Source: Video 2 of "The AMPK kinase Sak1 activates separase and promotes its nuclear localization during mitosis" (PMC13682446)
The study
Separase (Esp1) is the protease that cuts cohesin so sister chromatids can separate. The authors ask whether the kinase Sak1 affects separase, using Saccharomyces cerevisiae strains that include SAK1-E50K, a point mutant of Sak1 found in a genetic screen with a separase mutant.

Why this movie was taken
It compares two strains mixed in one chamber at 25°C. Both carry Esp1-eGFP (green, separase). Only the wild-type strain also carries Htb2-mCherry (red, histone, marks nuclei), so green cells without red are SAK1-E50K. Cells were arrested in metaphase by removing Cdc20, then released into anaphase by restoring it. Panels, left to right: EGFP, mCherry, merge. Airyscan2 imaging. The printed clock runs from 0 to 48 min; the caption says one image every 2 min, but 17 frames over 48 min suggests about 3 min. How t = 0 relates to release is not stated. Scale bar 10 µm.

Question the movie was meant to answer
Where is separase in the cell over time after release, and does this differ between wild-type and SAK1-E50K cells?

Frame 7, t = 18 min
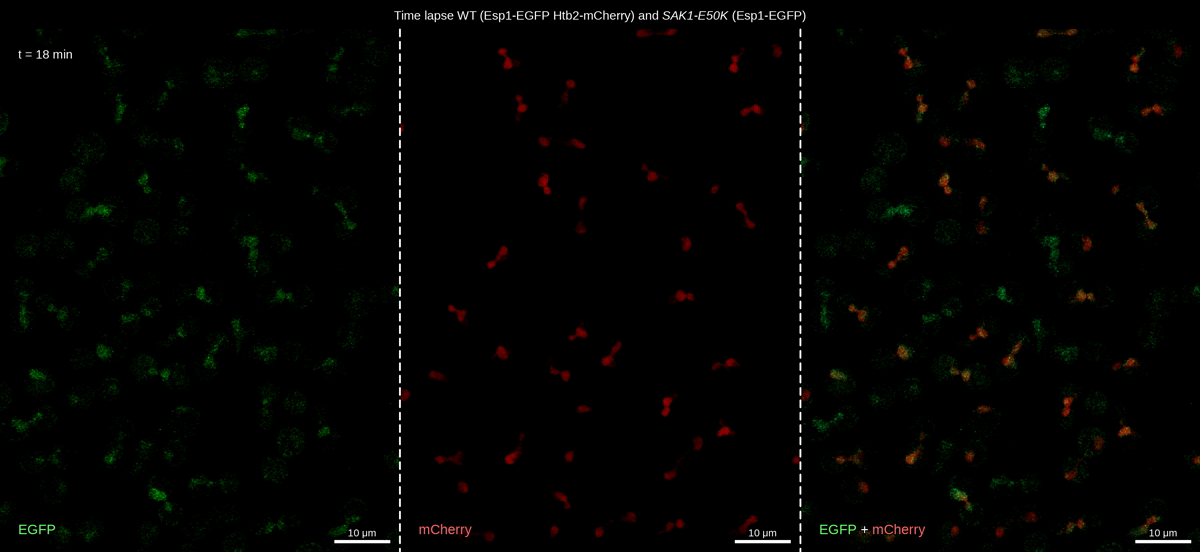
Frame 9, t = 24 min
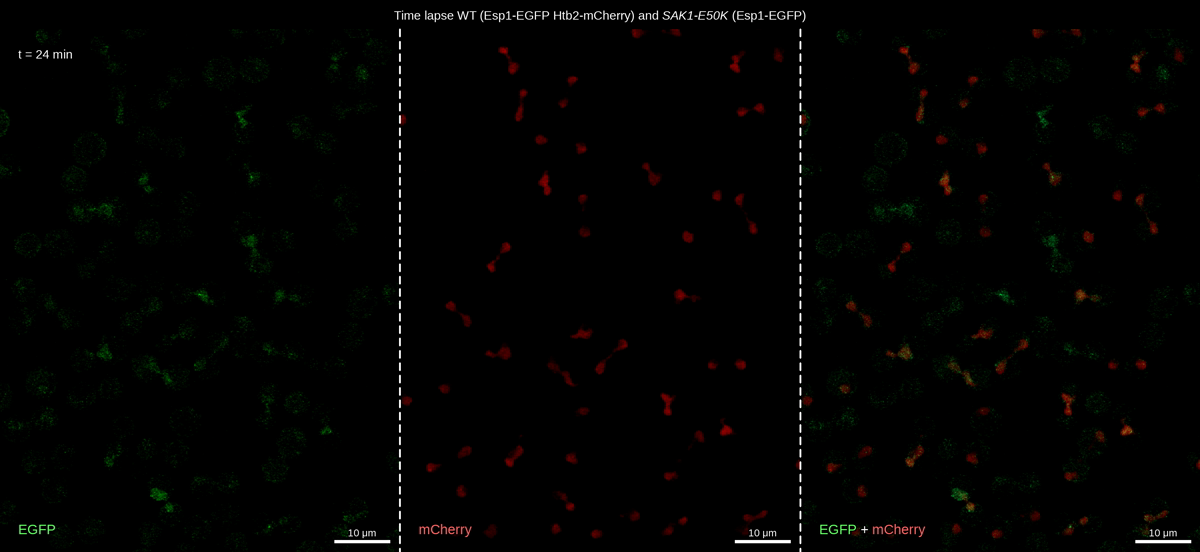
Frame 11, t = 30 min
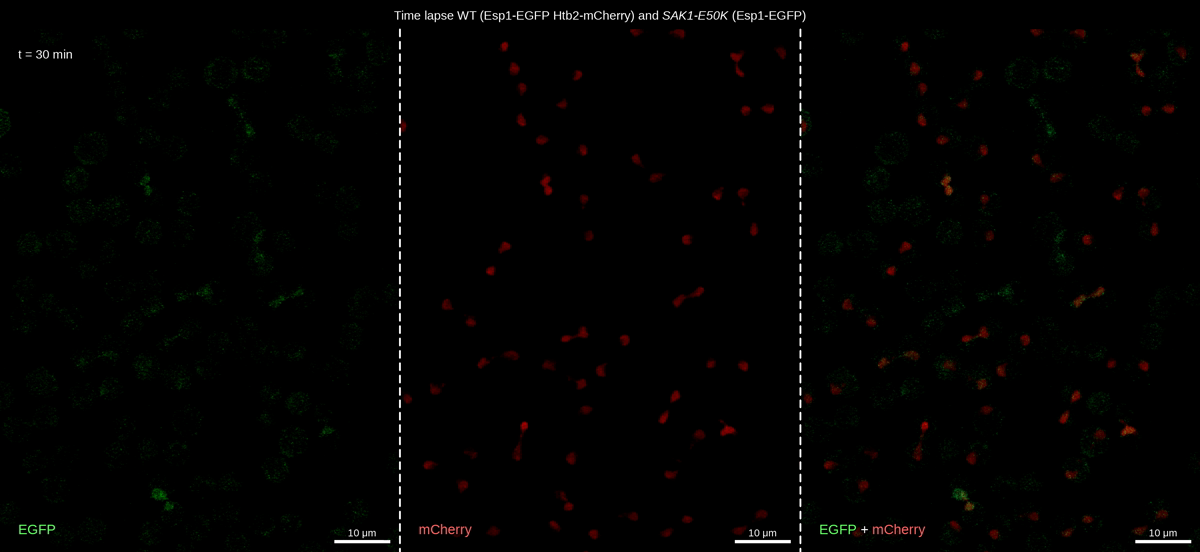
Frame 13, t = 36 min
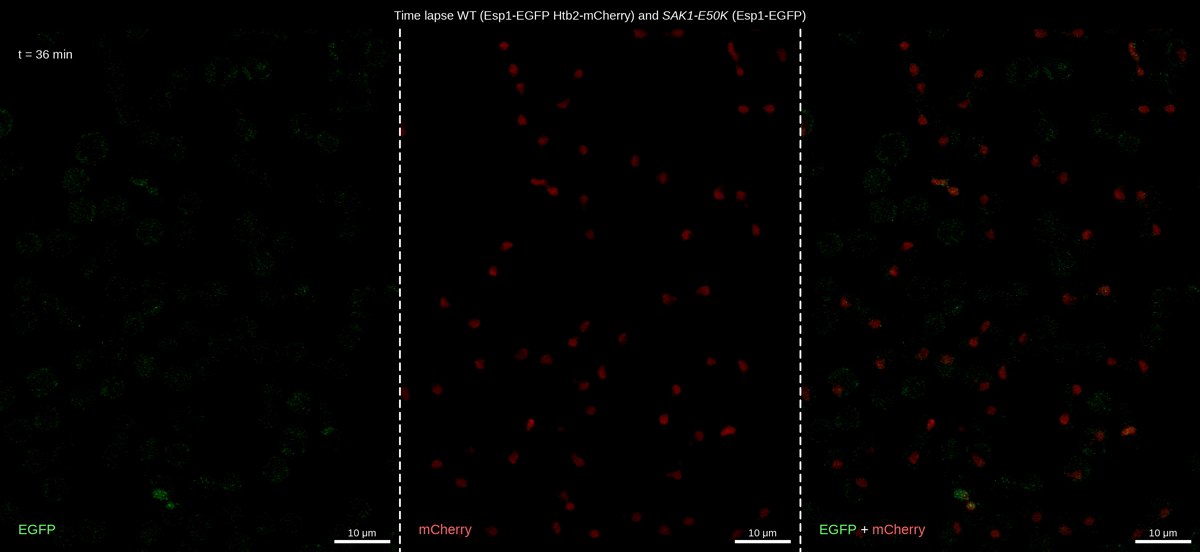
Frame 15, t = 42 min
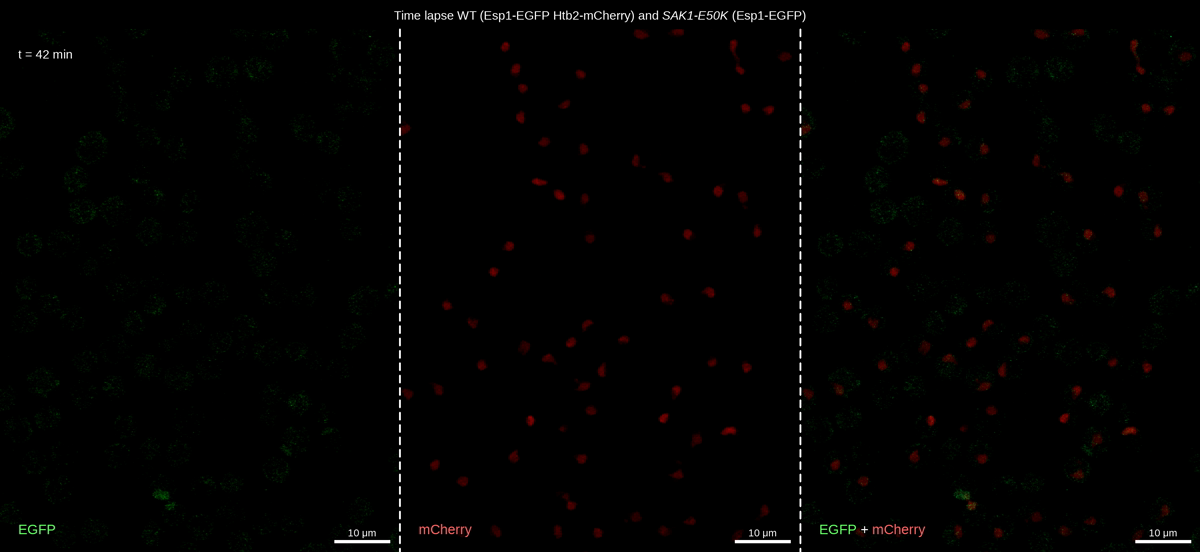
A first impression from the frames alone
Some wild-type nuclei lose separase before they elongate. Seen: one nucleus has lost most of its Esp1-eGFP at 27 min while still short, then elongates by 30 min. A second, rounded nucleus loses its Esp1 between about 12 and 18 min and stays a single compact mass in this plane, though its sister may lie out of focus. Known: securin retains Esp1 in the nucleus, and its destruction frees Esp1 to cut cohesin. Inference: nuclear clearance may follow securin loss directly and need not wait for spindle elongation. If cohesin cleavage lags, separase could be leaving before its job looks finished, so little of it may be needed at that point.

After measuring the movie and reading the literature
Separase leaves about when yeast nuclei stretch
In this movie the chromosome-cutting enzyme separase leaves yeast nuclei at about the time they start to stretch; 2 of 19 nuclei lost half of it slightly earlier, by less than the gap between pictures, so an earlier exit is not established.

The tests that would decide this cannot be run here: there is no spindle-pole, securin or cohesin marker, no depth information in the movie, and images are 3 min apart. One test that could be run, whether rounded nuclei shrink to daughter size, supports division along the optical axis in 1 of 4 and not in the other 3.

What is seen: in the best-fitting wild-type cell, bleach-corrected nuclear separase (Esp1) falls from 0.99 to 0.47 between 24 and 27 min while the nucleus lengthens only from 4.4 to 4.6 um; at 30 min it is 0.11 and 7.3 um. Histone stays in focus and the fall is about five times the scatter, so the first reader's description holds for this cell. The narrowing waist hints that division has begun, but this cell had stretched to 6.7 um earlier with Esp1 still high, so histone shape dates anaphase poorly. The other candidate is already stretching when Esp1 falls.

The wider count does not establish a separate order. Bleaching is heavy: nuclei that stay short lose half their green by 27 min. After correction, 17 of 19 in-plane nuclei reach half-loss after elongation starts, median lag 3.1 min; the 2 early ones lead by less than a frame. But half-loss is late in the process. At 30% loss the median is near zero and 6-8 of 19 are early, one by at least 3 min; with a later elongation threshold up to 11 of 19, and without bleach correction up to 18. The fair reading is that loss begins at about the start of stretching, unresolved within a frame, and is mostly completed during it.

Four wild-type nuclei lose Esp1 while round. No partner bud is in plane. In cell 11 a third of the histone signal goes before Esp1 falls, as if a sister had left the plane; the others remain unexplained.

In Videos 1 and 4, 0 of 12 hand-picked wild-type cells lost most Esp1 before stretching, judged without bleach correction.

The source text already reports nuclear Esp1 through early anaphase with later decline; I found no per-cell ordering, and its figures could not be viewed. The nearest mechanistic parallel opened is worm meiosis, where separase relocates seconds before chromosomes move. Securin's role, and how little separase might be needed, are untested here. I put about 70% on an ordinary early-anaphase exit with an early tail, and about 15% on a real minority that begins losing Esp1 first being shown by better imaging.

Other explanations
1. In a minority, Esp1 exit truly starts before elongation, following securin loss (about 20%). For: cells 23 and 17; 6-8 of 19 at 30% loss. Against: 17 of 19 at half-loss, 0 of 12 elsewhere. Securin was not imaged.
2. Focus loss explains the main cell (about 3%). Against: histone brightness of cells 21 and 23 holds at f10.
3. Bleaching and black clipping create the effect (about 5% as sole cause; a contributor to what the eye sees). For: uncorrected, up to 18 of 19 look early. Against: cell 23 still drops about 5 SD after correction.
4. Histone length misdates anaphase, because arrested nuclei thread through the neck (cell 23 at 6.7 um at f8). Likely contributor; untestable here.
5. Rounded nuclei lose Esp1 with no division at all. Not excluded for 22, 24 and 28. Against: no partner bud in plane, and cell 22 has a thin thread of signal at f4-f6, which hints at an out-of-plane part.

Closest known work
Nearest opened: PMC13682446 (source): same cells; nuclear Esp1 in metaphase and early anaphase, declining in late anaphase; no per-cell timing seen. Left as new: only a possible early start of loss in a minority, unproven.
PMC10760073 (passages opened): C. elegans meiosis; securin falls from about 3 min before anaphase and separase relocalizes seconds before chromosomes move. Same idea; different organism, and relocalization rather than nuclear loss.
PMC4647693 (passages opened): budding-yeast securin degradation timed against spindle-pole events; spindle elongation described as driven by securin degradation (securin-2A). Securin, not Esp1 location.
PMC5880407 (passages opened): securin promotes separase nuclear localization; spindle length followed after Pds1 depletion. No Esp1 exit timing seen.
PMC2193664 (Jensen 2001): requested, not in the open collection. PMC186323 (Agarwal and Cohen-Fix 2002): not opened; known from citations. PMC13175033: abstract only.

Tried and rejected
Focus loss alone for the main cell: rejected. Raw green as a clock: rejected, non-dividing nuclei halve by f10. First exponential bleach fit: somewhat low at mid-movie; replaced by control median, both tested. Daughter-size test for rounded nuclei: 1 of 4 supports, 3 of 4 do not. Left out of the timing set: 5, 10, 25, 26, 29 and edge cell 12; rounded nuclei treated separately. Cell 23 needed a manual baseline (4.4 um) and a search start at f10, because its earlier length swings gave a false onset at f5. Video 4 cell f dropped (mask touched the panel border), Video 1 cell V did not divide. SAK1-E50K nuclei not testable (no histone marker). Earlier draft called the finding an artefact at 85%; lowered, as the counts do not carry that.

